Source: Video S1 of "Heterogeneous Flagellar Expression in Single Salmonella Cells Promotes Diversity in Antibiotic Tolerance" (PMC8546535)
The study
The authors use fluorescent promoter reporters in Salmonella enterica serovar Typhimurium (ATCC 14028s) to tell apart individual cells that do or do not express flagellar genes within a genetically identical population, and compare how these cells behave, including under antibiotics.

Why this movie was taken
It belongs to the basic comparison of cells with the flagellin gene fliC on or off. Cells carry a plasmid with the fliC promoter driving eCFP (cyan; signal marks fliC-ON cells). They were grown in LB Miller at 37°C to early stationary phase and spotted onto a microscope slide; no antibiotic treatment is mentioned for this movie. Phase-contrast and fluorescence still images were taken immediately before the video to classify the cells. The frames shown are a single phase-contrast field (dark rods on grey) with no cyan signal, labels, clock or scale bar, so fliC status cannot be read from them. Frame interval, duration and pixel size are not stated.

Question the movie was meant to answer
Which individual cells move, if any, how do they move, and does this differ between fliC-ON and fliC-OFF cells?

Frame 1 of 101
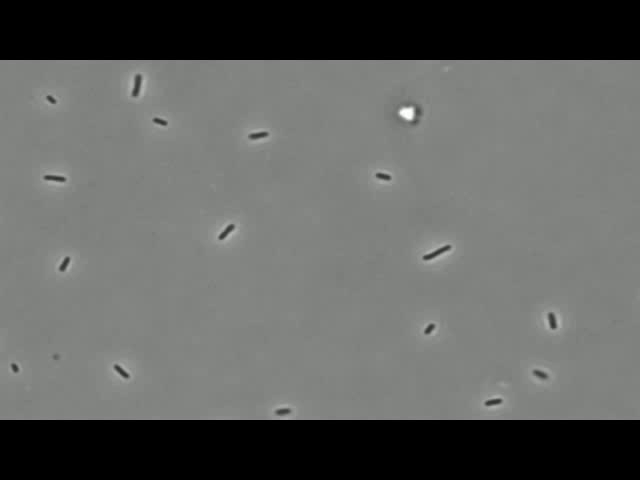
These Salmonella are genetically identical rods, yet each may or may not be building flagella. Assembly follows a hierarchy known from other work: FlhD4C2 switches on the basal body and hook genes, and once the hook is complete the anti-sigma factor FlgM is exported, freeing FliA (sigma-28) to transcribe late genes, including flagellin, *fliC*, and the motor proteins MotAB (PMC4173784). Feedback, notably between the FlhDC inhibitor YdiV and FliZ, can split a population into ON and OFF cells (PMC4173784). In an ON cell, proton-driven motors turn several helical filaments; counterclockwise rotation bundles them for a run, and clockwise switching breaks the bundle for a tumble. A cell without filaments should only jiggle and drift by Brownian motion, and so can an ON cell that is stuck to the glass or whose motors have stalled. The movie tests how closely promoter state predicts swimming.

About sixteen well-separated rods lie in random orientations, so neighbours should barely hinder one another. The longest is about twice the typical length and three times the shortest, so it is probably nearing division, as expected if some cells are still finishing growth on entering stationary phase. Most are sharply focused along their whole length, so they lie nearly flat, perhaps close to the glass. Phase contrast does not resolve the thin filaments, and one frame cannot separate swimmers from passive or attached cells.

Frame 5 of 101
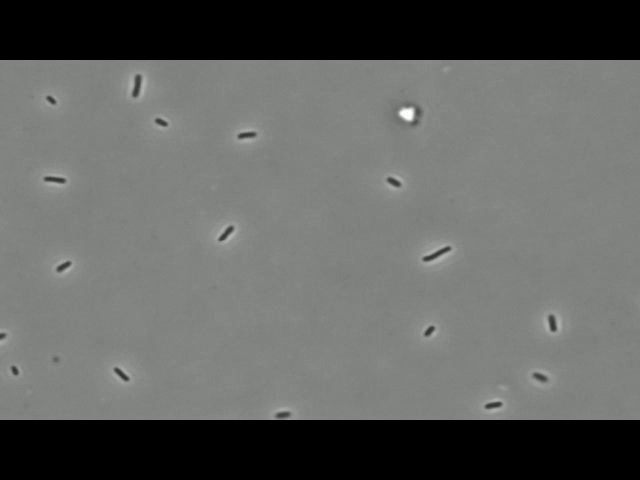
A few cells are now moving while most stay put, so the field contains at least two behaviours. The rod nearest the top centre and the shorter rod across the gap from it travel roughly along their long axes in opposite directions, covering about 0.6 and 0.8 of a body length. Flow would carry both the same way, so they are probably propelling themselves. The first also tips back and forth as it advances, which could be body wobble against a rotating flagellar bundle. Their uneven steps coincide, suggesting irregular frame timing rather than motor pauses.

A rod on the left turns steadily by about 30° with almost no net travel. It may be pivoting on a tethered filament or body, although rotational diffusion remains possible. A small rod between the top-centre rod and the tall rod near the top edge turns by a few degrees too. Another cell enters from the left edge. The remaining rods hold position and angle, apart from a shared image stretch. That stillness suggests surface attachment, so it cannot be read as *fliC*-OFF.

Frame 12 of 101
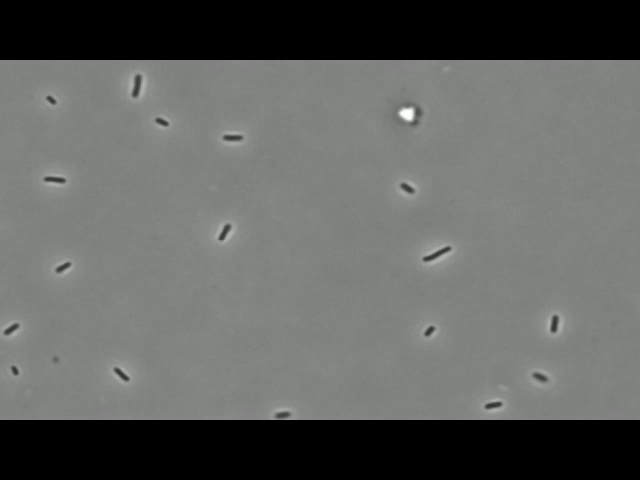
At least three cells are now propelling themselves, and none shows an obvious tumble. The top-centre rod and the shorter rod across the gap hold their opposite courses, covering roughly three-quarters and nearly one body length respectively. The cell entering at the left edge comes fully into view along its own long axis. Three headings among motionless neighbours strengthen the case against flow. The first two rods each tilt one way and swing back through about 20° while keeping course. A tumble should reorient the path, so this looks more like body wobble counter to a rotating filament bundle, which would make these cells probable flagellin producers.

Two other rods, one left of centre and one near the right side, swing by about 15–20° around a nearly fixed lower pole. They are probably held there by body or filament. Such small arcs could be motor-driven or hinged Brownian motion. Most remaining cells stay still, leaving their flagellar state unresolved.

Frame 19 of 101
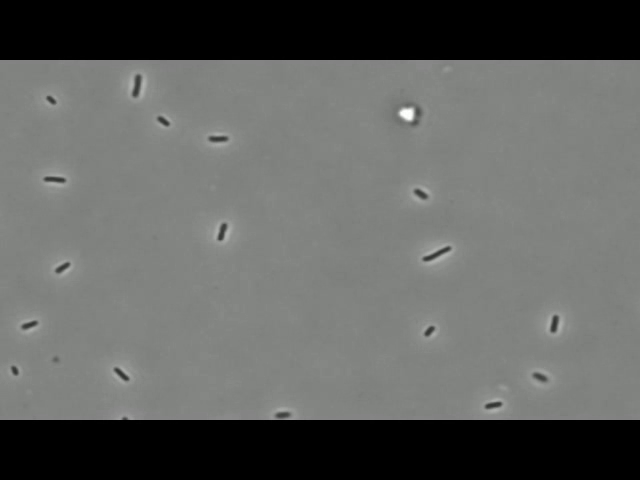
The swimmers keep running on smooth courses with no tumble, probably driven by bundled filaments turning counterclockwise. The top-centre rod advances about three-quarters of a body length, while the shorter rod across the gap and the left-edge cell each cover about one. Over this distance the first two tilt by nearly 20° and swing back without changing course, roughly one wobble per body length. If no turn is skipped between frames, this ratio does not depend on the unknown frame interval, and it broadly resembles the micrometre or two of travel per body turn known from *E. coli*, supporting body counter-rotation. The left-edge cell also travels at a shallower angle than its axis first had, perhaps another sign of wobble.

The rod left of centre pivots another 10–15° the same way about its fixed lower pole, suggesting tethering, although the arc is too small to prove motor drive. A new cell tip appears at the lower edge, possibly a fourth swimmer. The small rod near the top-centre rod turns by about 10°, and the others barely move, leaving their *fliC* state unknown.

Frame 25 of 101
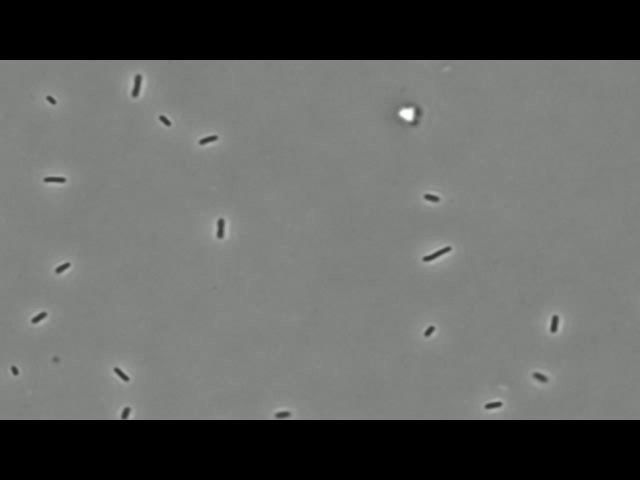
Four cells now swim. The one at the lower edge has driven most of its body into view, advancing roughly along its long axis, so its motors are probably turning a working filament bundle too. The top-centre rod covers about half a body length, and the shorter rod across the gap and the left-edge cell roughly two-thirds to three-quarters each, without tumbling. The first two again tilt by about 15–20° while keeping course, consistent with body wobble. The left-edge cell's axis and path both steepen, so a gentle curve now fits better than wobble alone. Drag from nearby glass on the counter-rotating body and bundle could bend its run, as could rotational diffusion.

The rod left of centre slips back by about 5°, then turns a further 20° in its earlier direction to near upright, its lower pole shifting little. Apart from that brief backward step its turning stays one-way, so a tethered pole still fits; hinged Brownian motion or weak motor rotation could drive it. The small rod near the top-centre rod turns by nearly 10°. The other rods barely move.

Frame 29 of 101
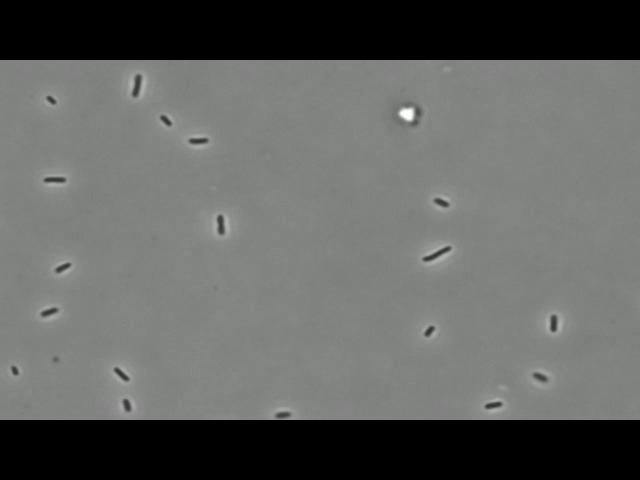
The four swimmers are still running without a tumble, so their motors are probably still driving coherent filament bundles. The top-centre rod covers about half a body length while the shorter rod across the gap and the left-edge cell each cover about 0.7. The left-edge cell's axis now flattens by about 10–15° as it advances, partly undoing its earlier steepening, so slow body wobble again looks as likely as the gentle curve I proposed. The lower-edge cell comes fully into view and swings about 40° over roughly half a body length. It keeps moving inward, so this is probably a large wobble or a bend in its run.

The rod left of centre shifts about one-sixth of its length along its axis, carrying its lower pole along. That weakens my reading of a firmly held pole: it may be diffusing freely, on a slack tether or feebly propelled. Its slight waist suggests it is dividing. Most other rods hold still, so they are probably attached, with *fliC* state unknown.

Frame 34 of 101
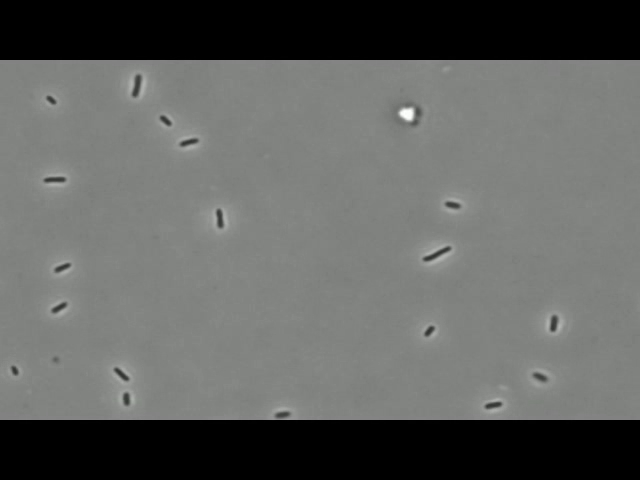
The rod left of centre now looks like a fifth, slower swimmer. It advances about a third of its length in small, even steps, in one direction along its axis, swaying by only a few degrees. Persistent directed travel fits propulsion better than diffusion or a slack tether, so my earlier tethered-pivot reading now looks wrong. Fewer or shorter filaments, drag from nearby glass, or its larger, apparently dividing body could explain the low speed, but the movie cannot say which.

The four other swimmers continue without a tumble, covering about half to two-thirds of a body length each. The left-edge cell steepens again by 10–15° after its earlier flattening while its course holds, which favours body wobble over a sustained curve. The top-centre rod and the shorter rod across the gap each tilt by about 15°, and the lower-edge cell swings upright, all still moving forward. Apart from a slight rocking of the rod near the right side, the remaining cells stay put, so swimming remains confined to a minority.

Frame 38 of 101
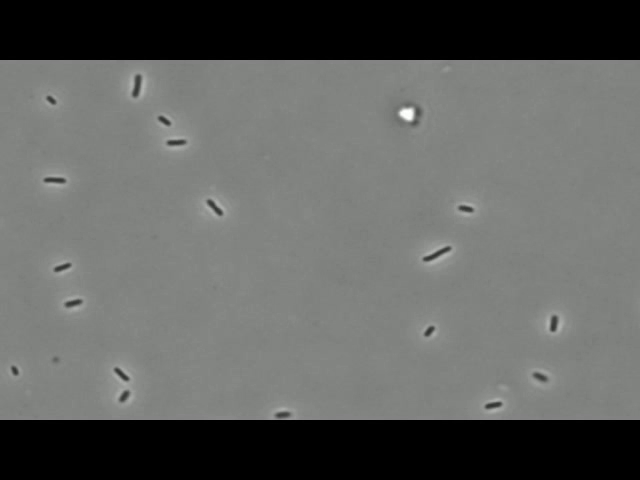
The rod left of centre has sped up, so its propulsion probably strengthened or its drag from the glass eased. It covers about 0.6 of a body length, close to the top-centre rod, which corrects my earlier view of it as a consistently slower swimmer. Its axis turns steadily by 35–40° in one direction and its course begins to bend the same way. This could be a curved run or a large wobble; it looks unlike an abrupt tumble, since the final large step is shared by all swimmers and reflects frame timing.

The lower-edge cell instead slows, advancing only about a fifth of its length while swinging some 40° beside a stationary neighbour. A tumble with a loosened bundle, hydrodynamic or filament contact, or wobble could explain this.

The other three keep running, each covering about 0.6–0.8 of a body length while tilting 10–15°. Several non-swimmers rock by only a few degrees, within Brownian range, so their *fliC* state stays unknown.

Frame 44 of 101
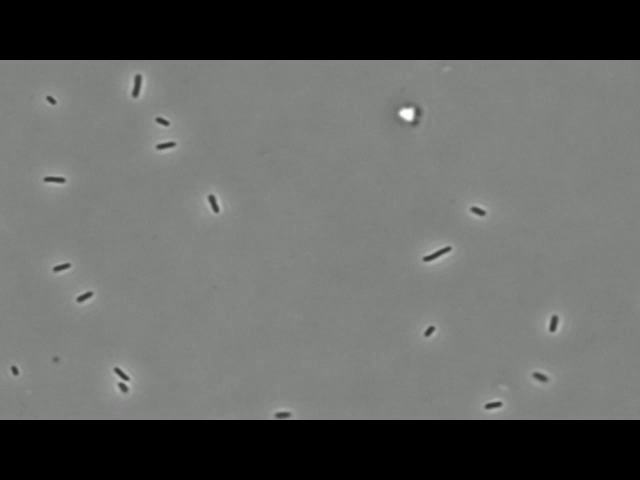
Swimming now varies between cells: three runs persist while two cells reorient. The lower-edge cell advances about 0.6 of a body length toward its stationary neighbour, then swings sharply, ending alongside it and nearly parallel. This is the strongest tumble candidate so far, but steric or hydrodynamic alignment with the neighbour fits equally well, and uneven frame timing hides how fast the turn was.

The rod left of centre advances only a fifth of its length, steepens by 20–25°, then nearly halts while others keep moving. Its earlier speed-up was therefore transient. Motor switching that loosens its bundle, or glass contact, could cause this.

The top-centre rod, the shorter rod across the gap and the left-edge cell cover about 0.55–0.85 of a body length, tilting 10–15° without tumbling. As the top-centre rod passes, a small bystander shifts slightly and turns by about 15°. It had already been turning this way more slowly before the swimmer drew level, so drag from the swimmer may add to the turn but probably does not explain all of it. This bystander is not firmly stuck.

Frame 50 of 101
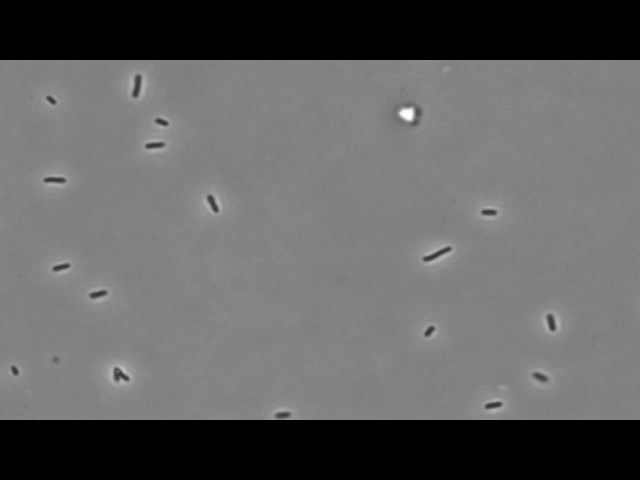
The lower-edge cell keeps propelling itself after reorienting, sliding about two-thirds of a body length alongside its stationary neighbour before swinging roughly 45° so that the pair forms a V. Its leading pole ends overlapping the neighbour's pole, so it is probably slipping over or under that cell. It stays nearly parallel during the slide and turns only on reaching the pole, which favours steric or hydrodynamic guidance over the tumble I suggested, although a tumble at the pole remains possible. The neighbour does not budge, supporting firm attachment.

The top-centre rod, the shorter rod across the gap and the left-edge cell run on, each covering about 0.55–0.75 of a body length with 10–20° tilts and no tumble. The rod left of centre stays stalled, so its halt outlasts a brief pause; glass attachment or stopped motors could explain it. The rod near the right side swings about 25° around its lower pole, consistent with tethering, whether motor-driven or Brownian.

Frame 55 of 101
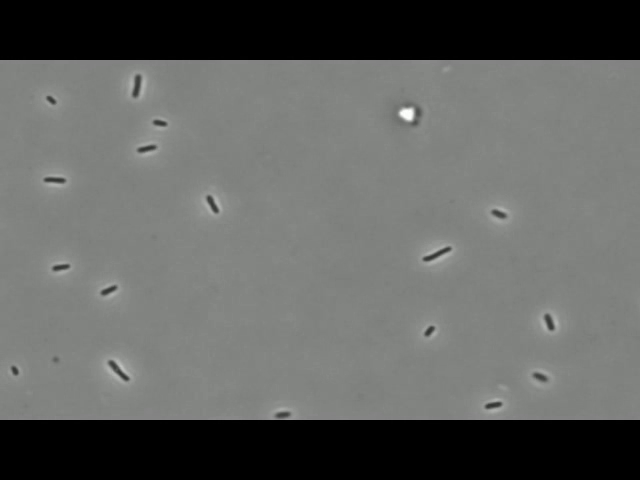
The lower-edge cell is still propelling itself while pressed against its stationary neighbour. It climbs roughly half its length past the neighbour's pole and swings back by about 40–45°, closing the V until the two bodies lie nearly end to end and partly overlap. The seemingly single long rod is therefore a pair, not a growing or filamentous cell. Because this swing undoes the previous one while travel continues, large body wobble or steric guidance now fits better than a tumble at the pole. The neighbour's far pole stays put, again pointing to attachment.

The top-centre rod covers about 0.4 of a body length, the shorter rod across the gap and the left-edge cell about 0.6, with 10–20° tilts and no tumble, so their bundles probably remain intact. The small bystander shifts slightly the same way as the passing top-centre rod, which fits fluid drag, although Brownian drift remains possible. The rod left of centre stays stalled.

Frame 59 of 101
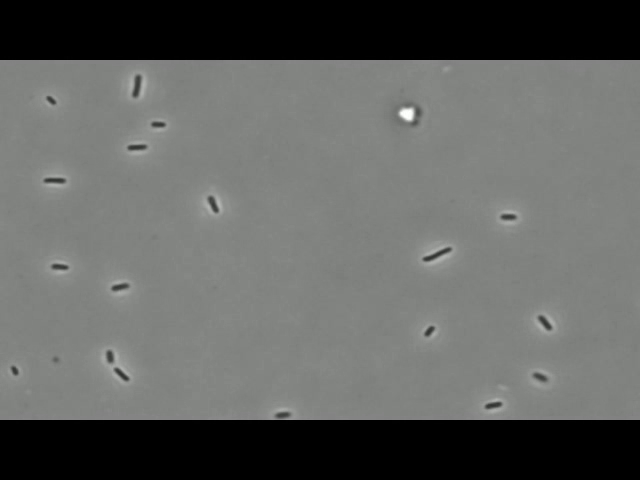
The lower-edge cell has probably freed itself from its stationary neighbour under its own propulsion. It advances about 0.6 of a body length, and their overlapping poles come apart until a narrow gap separates the two bodies. As it clears the pole it swings 30–40° toward upright. Release from steric guidance or another wobble could explain this, while a tumble seems less likely because it never stops advancing. The clean separation confirms two cells, and the neighbour's unmoved far pole again points to attachment.

The top-centre rod covers about 0.5 of a body length, the shorter rod across the gap and the left-edge cell about 0.6, each tilting 15–20° without tumbling.

The rod near the right side swings about 20° around its lower pole, still hinged. The small bystander and a rod near the left side rotate 10–15° with little travel. Brownian turning is enough for both, although the top-centre rod's wake may nudge the bystander. The rod left of centre remains stalled.

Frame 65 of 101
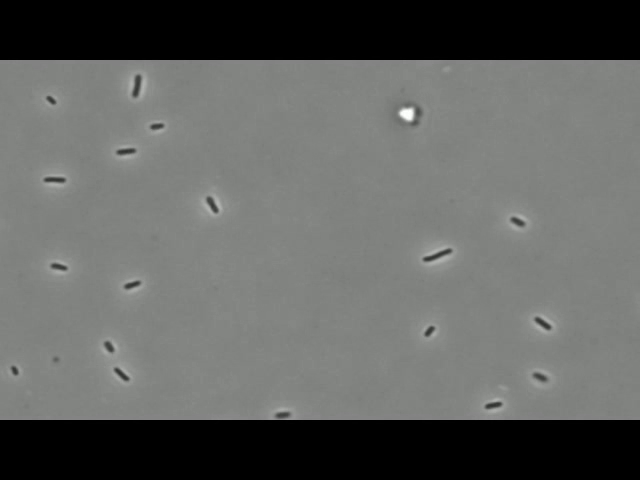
The lower-edge cell now swims clear of its stationary neighbour, so the contact has neither trapped it nor visibly stopped its motors. It advances about 0.7 of a body length, widening the gap, while its axis swings 35–40° and then starts back by about 10°. Because this swing occurs without contact and resembles those before the encounter, it favours intrinsic wobble over steric release alone. An off-axis filament bundle could make this short body wobble strongly, but that is a guess.

The top-centre rod, the shorter rod across the gap and the left-edge cell each cover about 0.6–0.7 of a body length without a tumble. The shorter rod tips by about 25°, more than usual, and its path bends slightly the same way, so a gentle turn is possible.

The rod near the right side swings 10–15° around its lower pole, still hinged. The small bystander drifts slightly in the top-centre rod's direction, compatible with wake drag or Brownian motion. The rod left of centre remains stalled.

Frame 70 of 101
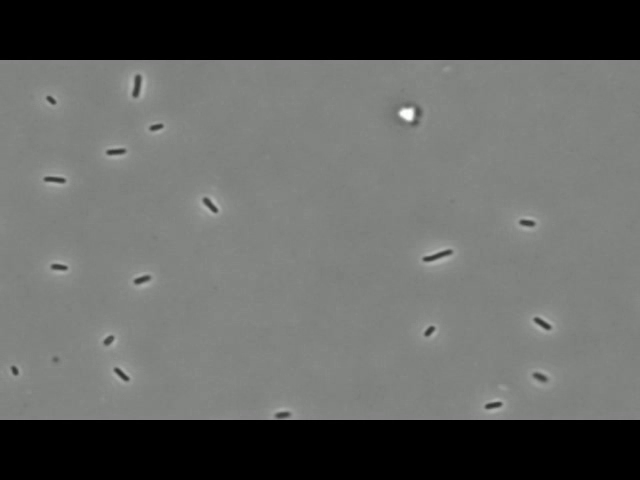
The lower-edge cell is still swimming, but its body now swings much more widely than the other swimmers' do. It advances about half a body length on a nearly straight course while its axis turns steadily through about 80°, passing upright midway. A tumble should redirect the path, so wide body precession against an off-axis filament bundle fits better, although a turn just beginning cannot be excluded. The cell also looks shortest near upright, as a body tilting out of the image plane would.

The top-centre rod, the shorter rod across the gap and the left-edge cell each cover about 0.5–0.6 of a body length without tumbling. The shorter rod's axis flattens by about 20°, crossing its line of travel, which favours wobble over the gentle turn I suggested.

The rod left of centre, still not swimming, pivots about 15° around a nearly fixed lower pole. It is therefore not rigidly stuck: a tether with Brownian or weak motor rotation is possible. The rod near the right side has almost stopped after swinging about 70° since frame 44, and it now looks slightly longer. Its free end has perhaps settled flat onto the glass, turning a hinged cell into an attached one. The longest rod, immobile at first, now tips a few degrees about one pole. Most others stay put, their *fliC* state still unknown.

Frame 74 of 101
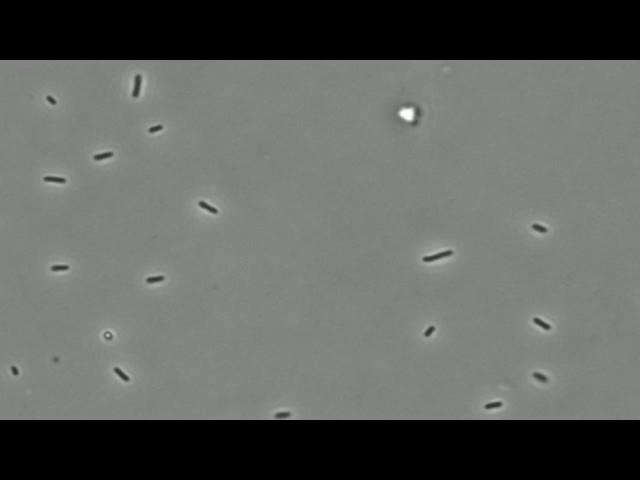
The lower-edge cell is now tipping fully out of the image plane. Its rod image collapses into a small bright-centred ring, as expected of a cell seen end-on, lies nearly flat again, then becomes a ring once more. This confirms out-of-plane tilt, but swings approaching 90° with only about a third of a body length of advance are too large for the steady wobble I favoured. A loosened or off-axis bundle, a tumble, or rotation about a pole caught on the glass now seem more likely. Brownian turning alone is unlikely, because other small cells barely rotate over the same frames. Any thrust along the viewing axis would also be invisible here, so its motors need not have stopped.

The top-centre rod, the shorter rod across the gap and the left-edge cell each run about 0.7–0.8 of a body length with 10–15° tilts and no tumble. The rod left of centre pivots another 15° about its lower pole, strengthening the case for a flexible tether, though not for motor drive.

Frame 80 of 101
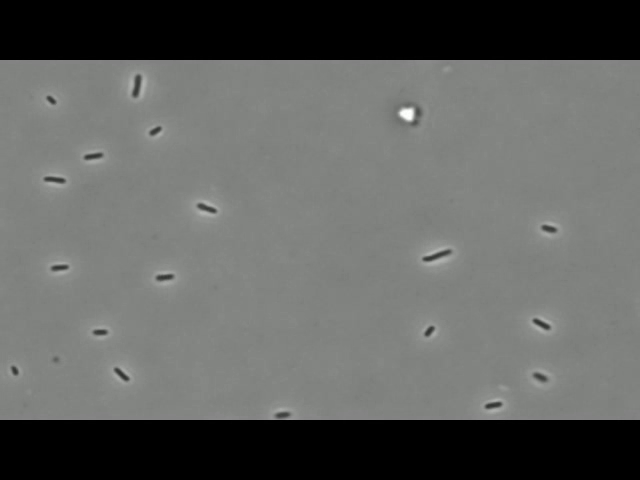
The lower-edge cell has probably begun a new run. It tips from end-on back into the image plane at the first step, then stays flat and advances about half a body length along its axis, almost keeping pace with the other swimmers, while tilting by about 15–20° and levelling out. Its motors are therefore still driving a bundle, and a pole held on the glass now looks unlikely. Its course also bends toward the left edge, away from its earlier line from the neighbour's pole. A redirected path after a slow, disordered phase makes a tumble the better fit, although out-of-plane swimming or glass contact could also have turned it.

The top-centre rod, the shorter rod across the gap and the left-edge cell each run about half a body length without tumbling.

The small bystander turns about 15° with little net travel although the top-centre rod is now far past, so wake drag is not needed. It has kept turning the same way for about 75° since frame 29, so a weak motor or a loose tether is at least as plausible as Brownian turning. The rod left of centre pivots another 10° or so about its lower pole, still not swimming.

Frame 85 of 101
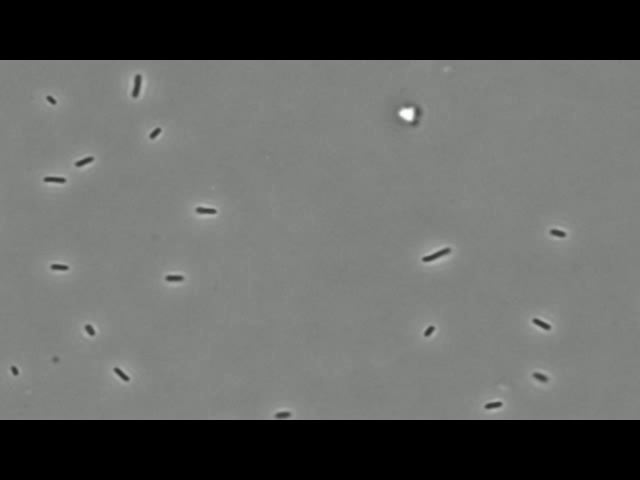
The lower-edge cell keeps its new run, but its body begins to swing widely again. It advances about 0.7 of a body length toward the left edge, first nearly aligned with its path, then turning steadily through about 60° until its axis lies strongly across it. Its course barely bends and it roughly keeps pace with the other swimmers, so its motors are still producing thrust. Wide precession around an off-axis bundle therefore fits this swing better than a second tumble, although a turn just beginning remains possible. The repeat also weakens the case that its earlier end-on tipping required a tumble.

The top-centre rod, the shorter rod across the gap and the left-edge cell each run about 0.5–0.7 of a body length with tilts of 15° or less and no tumble.

The rod left of centre pivots about 15° around its nearly fixed lower pole, still consistent with a flexible tether. The small bystander turns about 15° further the same way with only slight drift, so its rotation stays one-directional. The longest rod now tips back by about 4° around the same held pole, so its other end is free to move.

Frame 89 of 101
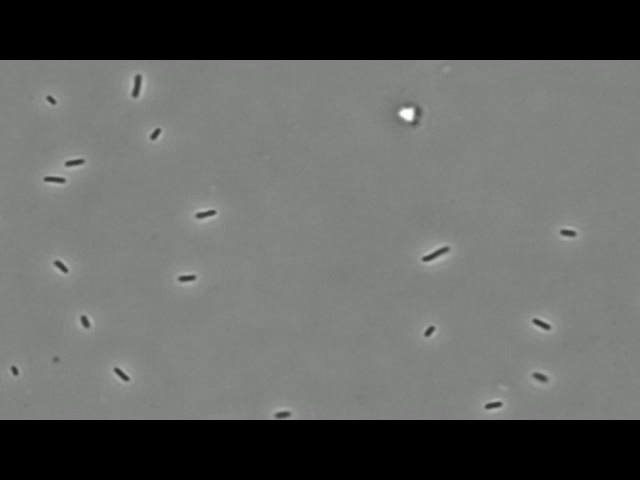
The lower-edge cell has probably turned into a new heading rather than merely precessing. It advances about 0.7 of a body length while its path bends from up and toward the left edge to nearly straight upward, and its axis steepens by 10–15° to lie close to that path. My last note favoured wide precession over a turn, and that now looks wrong. The bend is gradual and thrust never visibly lapses, so a partly disrupted bundle or drag near the glass fits as well as a full tumble.

The top-centre rod, the shorter rod across the gap and the left-edge cell each run about 0.5–0.7 of a body length without tumbling. The first nears another stationary rod, which does not shift.

The rod left of centre pivots nearly 20° about the same anchored pole, still suggesting a tether. A non-swimmer on the left rotates 35–40° around its middle with almost no travel. It is therefore not firmly stuck; Brownian turning or weak motor activity could explain this.

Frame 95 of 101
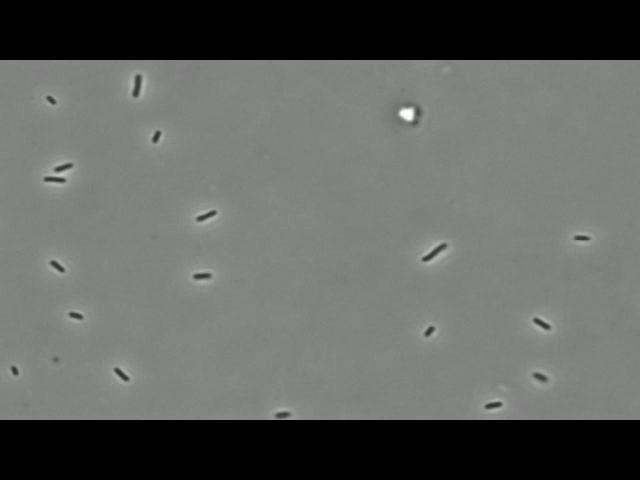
The lower-edge cell is still swimming, but its path now bends back toward the left edge, so the upward heading I called new in my last note did not last. It advances about 0.7–0.8 of a body length while its axis flattens by 45–50°, and its travel follows, nearly along the body by the end. Course and axis swinging back and forth together fit a wide, perhaps helical, path driven by an off-axis bundle better than a lasting tumble turn. Drag near the glass remains possible.

The top-centre rod glides about 0.6 of a body length to lie close beside the stationary rod, tilting about 10–15° and partly back. The neighbour does not move, consistent with firm attachment. The shorter rod across the gap and the left-edge cell each run about 0.9–1 without tumbling.

The rod left of centre turns about 10° around the same held pole as before. That pole was the lower one, but the body has swung past horizontal, so it is now the upper one; its steadiness strengthens the tether reading. The longest rod swings about 10° around its own held pole, its fastest turn so far, so it too is only partly attached. The non-swimmer on the left swings 15–20° and back with slight drift, which suits Brownian turning.

